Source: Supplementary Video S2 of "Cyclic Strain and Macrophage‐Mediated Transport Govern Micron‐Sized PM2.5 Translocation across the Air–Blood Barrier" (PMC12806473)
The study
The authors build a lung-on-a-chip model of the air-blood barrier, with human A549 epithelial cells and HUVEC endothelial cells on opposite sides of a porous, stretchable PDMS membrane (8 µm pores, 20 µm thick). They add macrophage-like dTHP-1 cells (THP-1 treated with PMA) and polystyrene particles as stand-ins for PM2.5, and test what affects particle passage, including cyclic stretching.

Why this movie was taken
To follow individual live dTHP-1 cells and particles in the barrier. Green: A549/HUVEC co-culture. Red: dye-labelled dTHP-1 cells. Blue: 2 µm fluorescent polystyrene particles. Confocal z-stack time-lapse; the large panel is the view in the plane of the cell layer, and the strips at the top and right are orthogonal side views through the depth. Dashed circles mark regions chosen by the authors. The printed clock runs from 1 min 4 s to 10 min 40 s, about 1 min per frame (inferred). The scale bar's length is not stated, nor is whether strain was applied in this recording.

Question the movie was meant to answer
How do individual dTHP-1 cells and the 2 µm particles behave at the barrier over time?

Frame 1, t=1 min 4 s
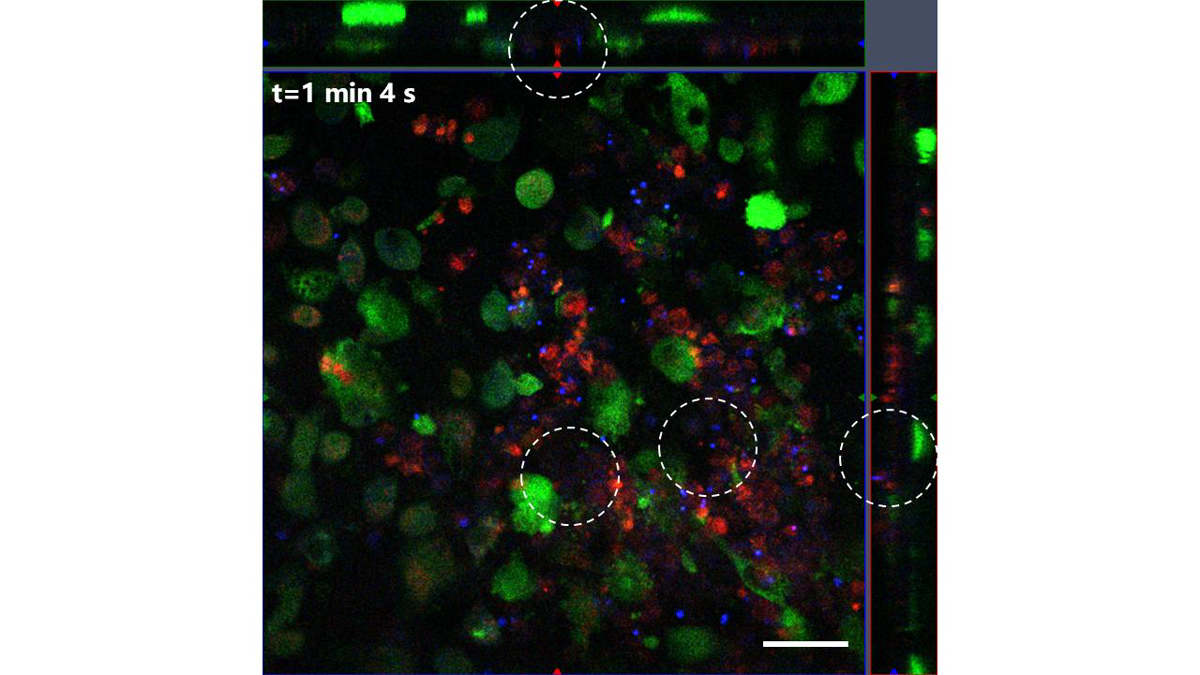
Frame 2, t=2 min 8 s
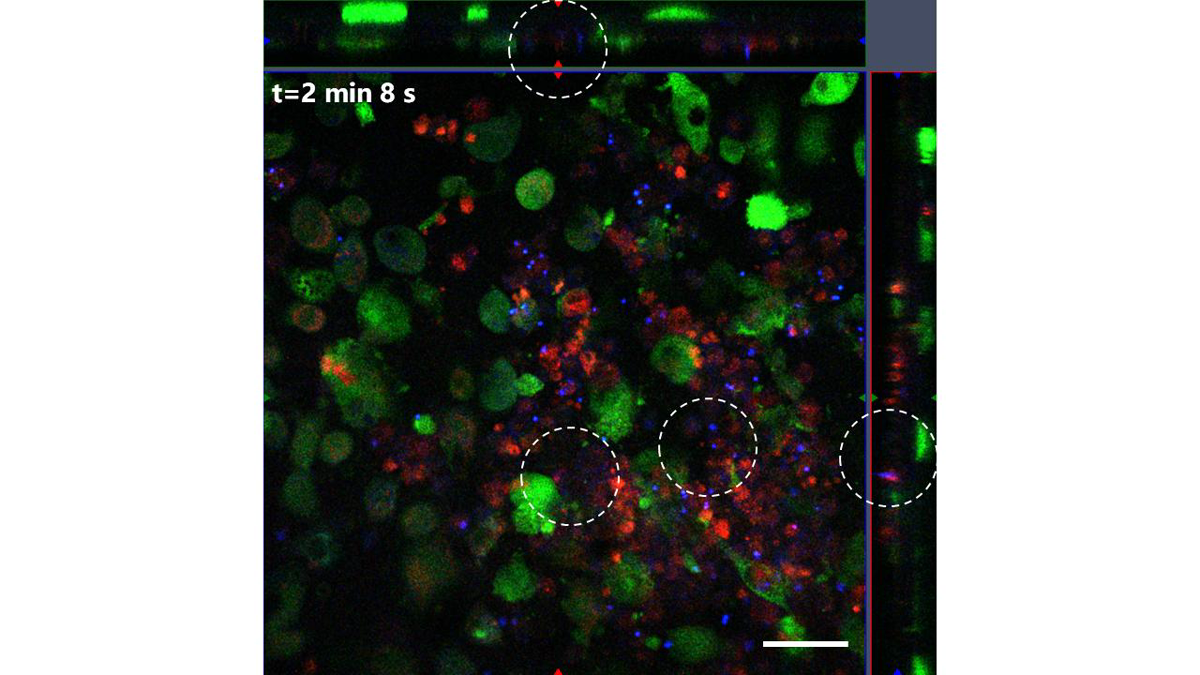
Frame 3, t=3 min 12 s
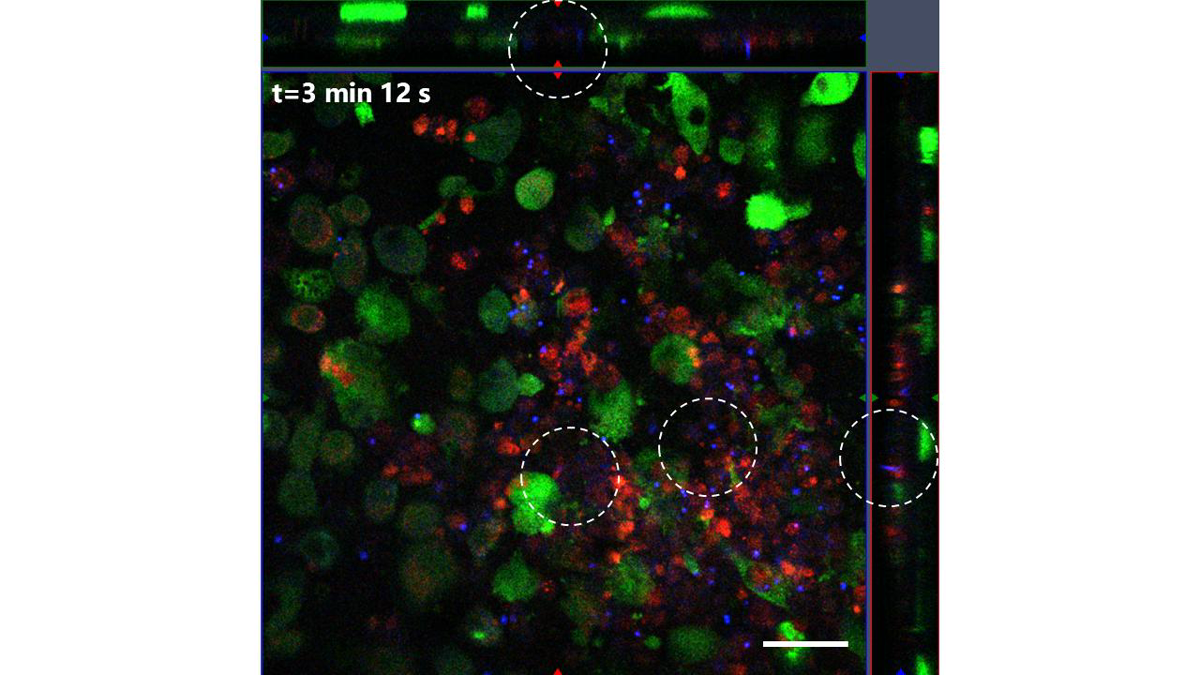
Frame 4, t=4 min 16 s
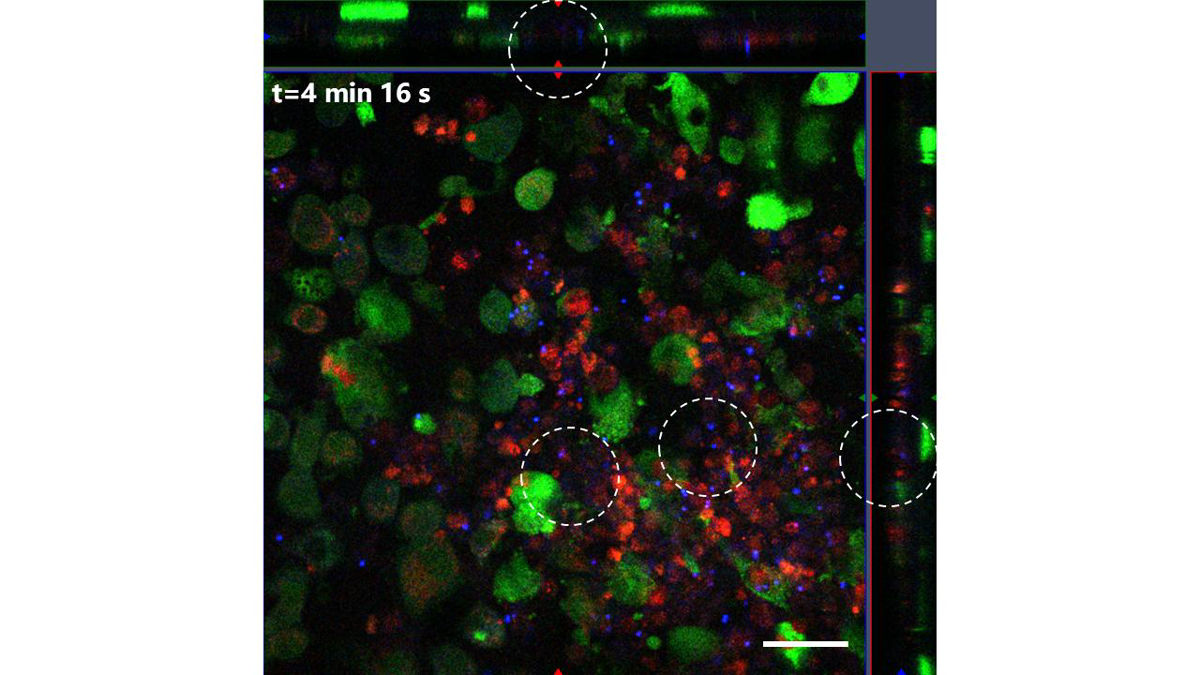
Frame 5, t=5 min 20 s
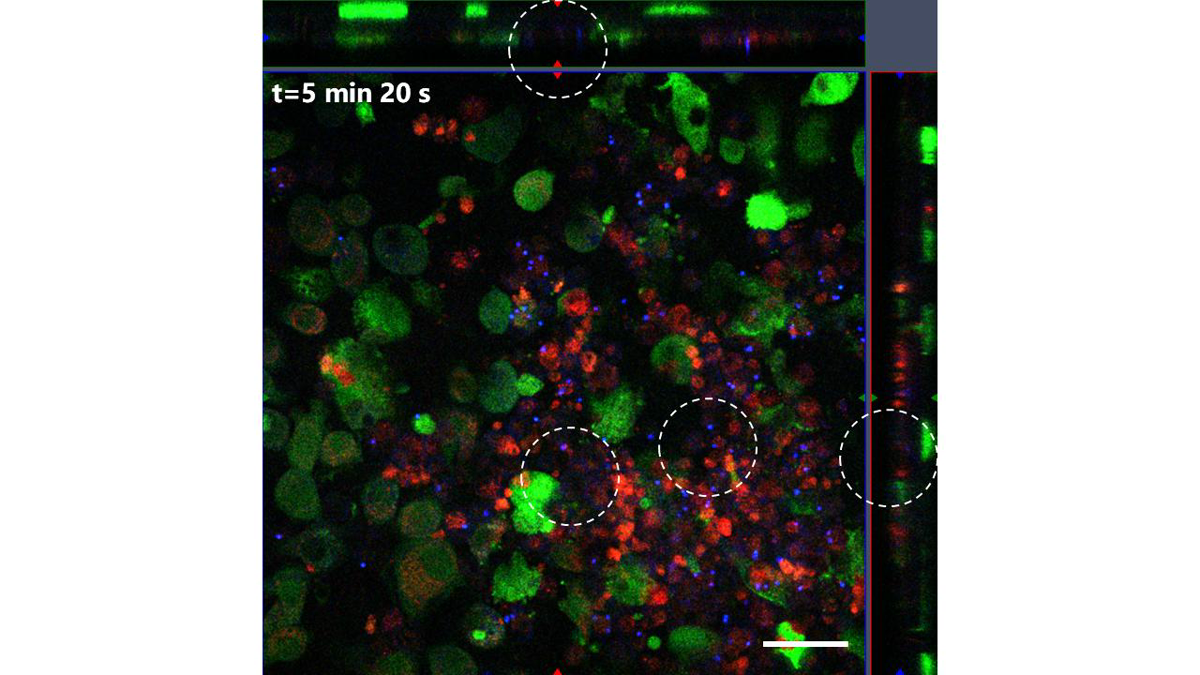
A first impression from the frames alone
One particle rises to the dTHP-1 level, then makes a fast sideways run with small dTHP-1 patches. Frames: one particle starts off the dTHP-1 level, on the side away from the bright barrier cells. It meets dTHP-1 signal by 2:08, slides more than five apparent diameters by 5:20 while rising to the dTHP-1 level by 4:16, then nearly stops. Neighbours barely move. The largest step is at least about 5 µm in a minute if the particle is 2 µm across. Earlier notes cite slower mean phagosome speeds in other macrophages (PMC5719076). Inference: a protrusion or cell edge, or a small motile fragment, captured and pulled it, rather than a whole crawling cell. Only small patches accompany it, and one dTHP-1 spot stays behind at the barrier cell like an anchored foot. The movement is toward the barrier but ends at the dTHP-1 level, so it shows capture, not crossing.

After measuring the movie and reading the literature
Bead travels with a dTHP-1 strand, then stops
One 2 µm bead, already touching a small piece of macrophage material, moved about 19 µm sideways together with it in four minutes while joining the level of the cell layer, then stopped there with no crossing seen.

What cannot be tested comes first: with no actin inhibitor, cell-free control, uptake stain or raw stack, the force that moves the bead is unknown. Everything below rests on one bead in one movie.

The event is real. A single 2 µm bead travels almost straight for 18.8 µm between 1:04 and 5:20, with a largest step of 8.8 µm in 64 s, and then hovers within a few micrometres (scale from the Figure S5 legend). Of 68 other beads trackable over frames 2-5, none moved more than about half as far. There is no likely identity swap or sideways drift.

The rise to the dTHP-1 level is also real, but a fifth to a third of it is the stack creeping in depth.

The red channel corrects the first reading. Red is already at the bead at 1:04, about twenty times background. A short strand joins it to a red spot beside the bright barrier cell. That spot first moves about 7 µm the same way, then stays, and the strand is parted by 4:16. Red then appears and fades at successive sites as the bead passes, so dTHP-1 material travels with it; bleed-through is excluded by a bead with almost no red. The moment of capture was not recorded.

I favour a dTHP-1 extension or fragment driving the run, at about 60%. Two measurements speak against it. A free bead would diffuse 8-9 µm each minute and settle about as fast, so speed proves nothing. And the nearly red-free bead drifted 20.6 µm while coming into focus, more slowly and less straight. Passive settling with attached debris is therefore a serious rival, at about 30%.

The motion did not recur in S3 or S4: 0 of 1,285 long tracks reached 18 µm, although those are drug-treated flat cultures. S1 has no beads to test.

The authors present this recording as a macrophage with an internalised bead crossing the porous membrane rather than moving laterally. This movie does not establish that: the run has a large lateral part, no whole red cell is resolved around the bead, uptake is untested, and the bead stops near the red layer. Figures 1, 3, 4 and 5 do not plot it; Figure S5 itself could not be displayed. Crossing in other samples (Figure 4) is not challenged.

Macrophage extensions that hold and move targets are known (PMC3791455). This is a new case of a known kind, most useful as a caution about the video's description.

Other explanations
Passive settling, rolling or fluid motion of a bead with sticky dTHP-1 debris: about 30%. For: a free 2 µm bead would settle about 7-9 µm/min and diffuse 8-9 µm rms per minute; the second bead, with almost no red, drifted 20.6 µm into focus. Against: straight path, red strand, arrest; the second bead was slower over any three steps (14 px against 31 px).

Whole dTHP-1 transmigrating with an internalised bead (the authors' reading): about 8%. For: red stays with the bead. Against: only spots a few pixels wide are seen, one stays behind, and the bead ends near the red/dim green layer rather than in the bright green layer. A dim cell body below display range is possible.

Ordinary phagosome transport: about 1%. Against: faster and longer than S3/S4 and than the means in PMC5719076.

Identity swap or drift: about 1%. Against: checks.

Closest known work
Nearest opened paper: PMC3791455. Macrophage filopodia hold E. coli and retract in under 2 min; after lamellipodium contact the bacteria move at 1.6-1.7 µm/min. It cites earlier work on filopodia pulling targets. Same: a macrophage extension holds and moves a target. Differs: surface-bound bacteria, glass, slower. Left as new: only the setting (live barrier co-culture, 2 µm polystyrene) and the strand parting while one spot stays behind, in 1 event.

PMC12806473 (source, opened): same event, described as transmigration.

PMC5719076 (opened): phagosome means of 1.9-2.5 µm/min, 2 µm phagosomes 1.2 µm/min effective. Differs: internal transport, and means rather than one peak.

PMC1913848 (filopodia as phagocytic tentacles) and PMC5427256: not openable; the first is known only through its citation in a check.

Abstracts only: PMC6750930 and PMC10585809 (macrophages leave membrane fragments or filopodial tip vesicles); PMC5938291 (islet macrophages capture blood particles).

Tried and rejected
XY drift: about 1.6 px or less, too small.
Depth drift: real, explains about a fifth to a third of the rise.
Identity swap: no competing bead above noise.
Bleed-through: rejected using a nearly red-free bead in the same movie. An earlier pure-blue side-view control caught the white circle and was discarded; automatic yz peaks after frame 4 in a check were also discarded.
Cluster jumps near (270,535) in a check: linking errors.
'Speed proves pulling': rejected, diffusion gives steps as large.
'Neighbours barely move' as a general rule: narrowed, because one neighbour travelled 20.6 µm.
S3/S4 as a strict negative: rejected, since they are drug-treated, flat cultures and the linking radius limits very fast jumps.

